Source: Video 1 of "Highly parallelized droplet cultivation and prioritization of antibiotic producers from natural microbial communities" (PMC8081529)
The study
The authors enclose cells from a grassland soil community in water droplets of about 200 pL in fluorinated oil, stabilised by surfactant, incubate them in bulk for about a month, and screen them for antibiotic production using fluorescent reporter bacteria.

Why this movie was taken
It documents the on-chip step meant to add reporter cells to incubated droplets. Bright-field, 5x objective; no fluorescence is shown. Single panel: a horizontal channel guides reinjected droplets; a channel from the top holds the reporter cell suspension; the black tips are electrodes that apply an alternating electric field across the channel. Droplets may hold microbial growth and soil particles, which the paper says look dark. The reporter is E. coli or B. subtilis; which one is not stated for this movie. Recorded at 800 frames/s (1.25 ms apart); the printed clock runs from 0 to 162.50 ms. Frames are repeated in the file. No scale bar.

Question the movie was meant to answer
What happens to the droplets and the reporter suspension as droplets pass the top channel and the electrodes?

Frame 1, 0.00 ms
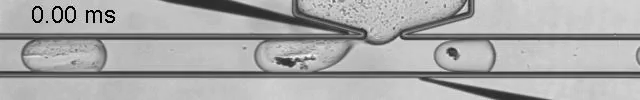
Each droplet is a tiny isolated culture: soil cells, their descendants and whatever they secrete share about 200 pL of water. Surrounding oil and a surfactant film keep neighbouring cultures from merging. Reporter bacteria can test a culture for antibiotics only if they get inside, so the device must briefly breach that film. In picoinjection generally, an alternating field destabilises the surfactant layer, the two aqueous phases join, pressure pushes suspension in, and flow shears the connection. The movie tests this delivery step; growth inhibition by an antibiotic would take far longer than 162.50 ms.

The reporter suspension, speckled with what are probably cells or small clumps, is held at the nozzle by interfacial tension and bulges into the channel. The droplet beside it is drawn into a point that reaches toward this bulge, so they are touching or nearly so; one frame cannot show whether fluid is passing. Its dark mass and the compact clump in the droplet on the other side of the nozzle could be microbial growth or soil particles.

The clearer, shorter droplet on the lower-electrode side and the larger, speckled ones opposite hint at leftward travel and reporter uptake, but inherited contents and unequal droplet sizes could explain that too. Later frames must settle direction and transfer.

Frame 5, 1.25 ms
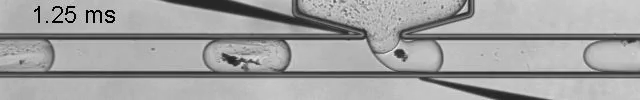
The droplets travel leftward, as the dark mass and compact clump each keep their shape while moving downstream together. The culture with the dark mass has let go of the nozzle and rounded up at both ends, so the point seen earlier was its trailing end, probably the last of a liquid bridge being stretched and pinched off as surface tension closed the droplet.

The next culture, with the compact clump, has now reached the nozzle. The reporter suspension pushes a speckled finger within its outline, deeper than the earlier bulge, and the droplet's leading side is bent around it. Most likely the field has ruptured the surfactant-stabilised oil film and pressure is driving reporter cells in. A curved edge still surrounds the finger, however: either unmixed liquids meeting or an oil film that still separates them. This droplet's contents beyond the finger remain clear, so it offers a before-and-after test as it leaves.

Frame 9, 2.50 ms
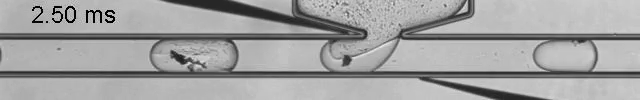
The reporter suspension is now very probably flowing into the culture with the compact clump. Speckled fluid runs unbroken from the nozzle into the droplet and curls toward its leading end, while the droplet's trailing edge still reaches back to the nozzle's upstream lip. The line between the speckled and clear fluids is thinner and fainter than the droplet's oil-facing edges. This favours two joined but unmixed watery liquids over the oil film left open earlier. Nozzle pressure probably drives the inflow as the droplet moves downstream and stretches the connection, which has not yet broken.

The culture with the dark mass, now detached, carries lengthwise streaks of speckles and a faint internal boundary at its front, consistent with reporter fluid that has entered but not yet mixed. Until mixing occurs, its reporter cells would meet secreted compounds unevenly. The next culture approaches mostly clear, with a dark fragment at its edge, offering another before-and-after comparison.

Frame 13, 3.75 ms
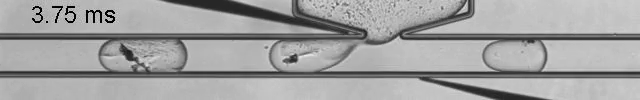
The culture with the compact clump now very probably holds reporter cells. Speckled streaks trail behind its clump through fluid that was clear at the nozzle two frames ago, so this before-and-after test supports transfer over inherited contents. Its connection to the nozzle has narrowed to a tail at the downstream lip, while the suspension has withdrawn to a shallow bulge. Inflow is therefore ending as droplet motion stretches the neck and interfacial tension narrows it. The tail may still be joined, but it repeats the point seen at 0.00 ms, supporting that reading as a late stage of injection.

In the released culture ahead, the dark mass has turned more steeply across the droplet, so its fluid is circulating, probably driven by drag near the channel walls. A sharp line at its front still separates fluids, so mixing is incomplete: reporters and secreted compounds probably remain partly segregated. The next culture, still mostly clear, approaches without touching the suspension.

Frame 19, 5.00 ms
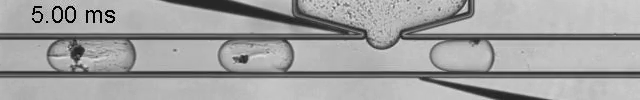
The culture with the compact clump has now sealed itself off from the reporter supply. Its tail has broken and its trailing end has rounded, repeating what the culture ahead did, so the tail at 3.75 ms was indeed a late stage of injection. Speckles remain inside and the droplet is now about a fifth longer than on arrival, so it probably leaves with reporter cells on board. The suspension left behind swells back into a rounded bulge: pressure refills it, while interfacial tension holds it until the next culture arrives, still mostly clear and not touching. Little is lost to the oil. A single tiny speck rides between the two released cultures, probably a satellite droplet from the earlier neck break.

In the culture ahead, the dark mass now stands across the droplet, and the front boundary lies near the midline, with speckles mostly on the nozzle side. Models of droplets in straight channels give two circulating halves mirrored about the midline (PMC9144237), which probably keeps the injected fluid on its side of entry. Bacterial swimming is far too slow to redistribute cells within milliseconds, so flow is placing them.

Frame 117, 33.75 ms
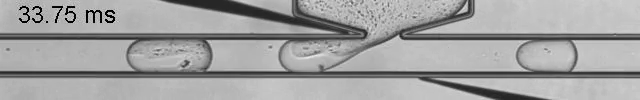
Delivery has become a repeating cycle: since 5.00 ms six more cultures have joined the reporter supply, and the last two met the nozzle about 3.5 ms apart. The cultures carrying the dark mass and compact clump have left view, and ones with only small fragments or almost clear fluid are now injected the same way. Delivery therefore does not require much visible content, which a fair screen needs.

The culture at the nozzle is still joined. Its trailing edge stretches back to the upstream lip while speckled suspension streams into clear fluid. The released culture ahead is about 30% longer than it was on arrival. Because droplets fill the channel's width, length roughly tracks volume. Allowing for the rounded ends, injection has probably added about a third, so secreted compounds fall to roughly three quarters of their former concentration. Its speckles again lie mainly on the nozzle side, so mixing remains incomplete.

Tiny specks keep appearing in the oil just downstream of the nozzle, about one per released culture. They are probably satellite droplets from neck breakage, a negligible reporter loss.

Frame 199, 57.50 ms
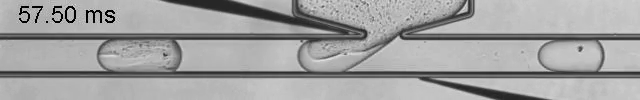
The device has just dosed a culture unlike the others. From 41.25 ms one droplet arrives with fine branching threads packed into its rear half, probably the hyphae of a filamentous bacterium or fungus that grew during incubation. In other work, Streptomyces mycelium almost fills picolitre droplets within a day (PMC8166820). The reporter finger enters this droplet at 46.25 ms, but its edge is ragged against the mesh. Just after release, speckles appear across the droplet's full width within the mesh, where other cultures keep a clear band. The threads probably break up the incoming stream and bring reporters close to the growth, though crossing threads can themselves look like specks.

This culture lengthened by only about a fifth, but so did a nearly clear one that also came about 3.5 ms after its predecessor. Cultures arriving 5.4–5.6 ms after theirs lengthened by about a third. Arrival time, rather than contents, therefore seems to set the dose: the suspension keeps swelling until the next culture taps it.

The latest droplet was still separate at 55.00 ms and held a speckled finger at 56.25 ms, so joining takes less than 1.25 ms. In the released culture ahead, a dark fragment has drifted from the leading end along the midline to the rear, moving slower than its droplet. Its fluid is therefore circulating, though this view cannot show whether the fragment lies near floor or ceiling, where drag is strong. A clear band persists opposite the nozzle, so mixing is incomplete.

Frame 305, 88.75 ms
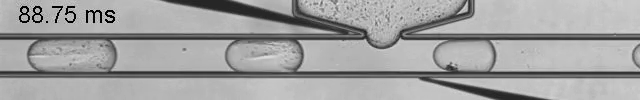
The device's delivery cycle has held through six more cultures, and heavy contents did not stop it. A culture with a large dark clump reached the bulge at 70.00 ms, took in a speckled finger with the clump lying against its edge, and was sealed by 73.75 ms, about a quarter longer. The clump stayed whole and moved into the droplet's rear among the speckles, so this culture and its reporters are probably already close together.

The newly released culture has also lengthened by about a quarter between its approach and its release. Its volume has probably grown by a quarter to a third, so its secreted compounds are diluted only modestly. It is speckled across its rear, while its fluid stays clear opposite the nozzle toward the front. That pattern appears within about 1.25 ms of release, so the speckled tail probably recoiled into the droplet after the neck broke, starting the mixing I had linked mainly to circulation.

The older released culture still shows a midline boundary and is about 15% longer. It was already about 10% longer on arrival, and it came after a wait of about 5.4 ms rather than 4.7 ms and gained slightly more, so both starting size and dose contribute.

The full bulge and clear oil gaps indicate that supply and separation persist. The next culture's dark clump now awaits the same step.

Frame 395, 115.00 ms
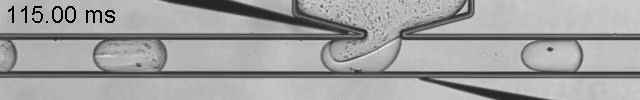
Field-induced joining remains fast. The culture now at the nozzle and the reporter bulge were still two separate rounded bodies, touching or nearly so, at 113.75 ms. By 115.00 ms a speckled finger fills much of the droplet's nozzle side, so the surfactant film probably failed within about 1.25 ms. The dark clump, perhaps microbial growth or soil, still lies in clear fluid, so reporters have not yet mixed with it.

The culture released just before supports recoil as the first stirring step. As its stretched rear snapped back, its dark fragment jumped from the far wall to near the midline while speckles spread across the rear. Its length then stayed constant, so the dose is sealed in.

The dose again follows the wait. Four cultures in a row arrived 4.8–5.0 ms after the one before and lengthened by nearly equal amounts, 27–29%, whereas the one just released came after only 3.7 ms and lengthened by 21%. The bulge was still growing when the present culture reached it, so supply probably accumulates steadily between cultures instead of stopping at a fixed size.

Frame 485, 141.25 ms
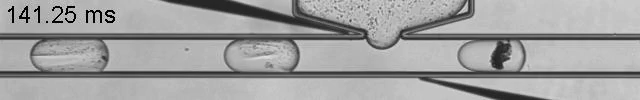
The device is still dosing every culture it receives, and the latest dose took less than 3.75 ms. The culture was touching or nearly touching the bulge at 137.50 ms, held a speckled finger at 138.75 ms, trailed a thinning neck at 140.00 ms and is now sealed. It has lengthened by just over a quarter, close to the earlier same-droplet values. The bulge was again still growing on contact, consistent with arrival time setting the dose.

The culture's small fragment stayed in the droplet throughout, and no clear fluid visibly entered the nozzle. Flow therefore appears one-way, which would protect the shared reporter supply from soil microbes, although single cells escaping backward would be hard to recognise. In other work, picoinjected RNA droplets showed about 0.3% mixed signals, so carry-over was rare (PMC3637249).

In the culture ahead, circulation carried the fragment from the front half to the rear in 5 ms, yet the midline boundary persists. Circulation moves contents along each half faster than it mixes across them.

The next culture carries a large dark mass, testing delivery into a crowded droplet.

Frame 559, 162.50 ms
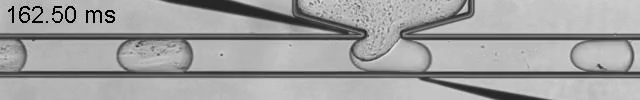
The device is still giving each culture its own reporter dose as the movie ends, and crowding has not blocked it. The culture with the large dark mass held a speckled finger at 143.75 ms and was sealed by 146.25 ms, about 29% longer, much as expected for its 5.3 ms wait. The mass turned from across the droplet to along it and stayed whole, with speckled fluid around it. In the next culture a dark fragment sat right at the upstream nozzle lip at 148.75 ms, yet it left with its droplet, which again suggests one-way flow.

The final droplet shows how quickly a dose enters. At 161.25 ms it was clear of the bulge; by 162.50 ms a speckled finger fills much of its front. Its trailing end kept its usual pace while its front surged ahead, lengthening it by about a quarter. Inflowing suspension probably pushed its fluid forward, although bending around the finger adds some length. Much of the dose may therefore enter just after joining. It followed a gap of about 6 ms, but never detaches on screen, so its final dose is unknown.

The cultures already sealed answer whether longer gaps enlarge the dose: those following within about 4 ms gained about 21% in length, those after more than 5.3 ms about 32%. The suspension probably feeds in at a nearly constant rate, so each culture takes whatever accumulated since the last.

The movie supports rapid, repeated delivery. Reporter survival and antibiotic inhibition remain untested.

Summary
Each droplet isolates a small soil culture and its secretions behind a surfactant-stabilised oil film. The device opens that film briefly and adds reporter cells, probably through field-induced joining and nozzle pressure. At 0.00 ms, one culture is pulling away from the nozzle. By 3.75 ms, the next carries speckled suspension behind its clump, in fluid that had been clear; its neck breaks by 5.00 ms. The cycle then repeats about every 4.9 ms. All 33 cultures that could be compared before and after the nozzle came out longer, by 28% on average (range about 19–36%), or roughly a third in volume, so secretions are probably diluted only modestly. Joining takes less than about 1.25 ms, and one complete delivery took under 3.75 ms. Contents did not prevent dosing: a culture full of branching threads (46.25 ms) and ones with large dark masses (71.25 and 143.75 ms) were injected like nearly clear ones. The dose instead follows the wait since the previous culture. Recoil and circulation then stir each sealed culture, but clear and speckled fluids usually remain partly separate. The last culture is still joined when the movie ends.

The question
As cultures pass the nozzle and electrodes, each one seen through the step joins the reporter suspension, receives a dose, breaks away and stays separate from its neighbours. The suspension then swells back, leaving about one tiny speck in the oil per release. The movie answers this clearly for fluid transfer: 1.25–5.00 ms follows one culture from joining to sealing, and 137.50–141.25 ms repeats it. Clear incoming and speckled outgoing cultures support reporter delivery, but without fluorescence the specks are only probably cells or clumps. The field's role is answered only partly, because no field-off passage is shown. Reporter survival, cell number per droplet and antibiotic inhibition are not answered.

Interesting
1. Added volume depends strongly on arrival spacing. Across 32 cultures, the gap since the previous culture (3.5–6.0 ms) and the gain in length correlate at 0.96, and still at 0.95 once starting size is allowed for; the gap to the next culture does not predict the gain. The added volume therefore varies about twofold, probably because suspension feeds in at a constant rate and each culture takes what has accumulated. Confident for volume; that reporter number follows is likely but unseen. Even spacing, or a marker dye in the suspension to normalise reporter signal, would test and correct it.

2. Reporters initially occupy only part of most cultures. At 33.75 and 115.00 ms, released cultures keep a boundary between speckled and clear fluid, so early antibiotic exposure may be uneven. Confident about segregation, unsure that it matters over a long assay; track fluorescent reporters and a dye for seconds to minutes after injection.

3. Visible growth differs greatly between droplets. Many incoming cultures look clear, some hold cohesive dark clumps, and one (41.25–52.50 ms) is packed with branching threads, probably hyphae, around which speckles spread across the whole width. A mycelial culture, the form in which many soil antibiotic producers grow, may therefore meet its reporters sooner than a clear or clumped one. Moderately sure that the threads are hyphae, low confidence about the contact, because single cells may be invisible, clumps may be soil and only one such droplet is seen; stain DNA, image at higher magnification and sequence sorted droplets.

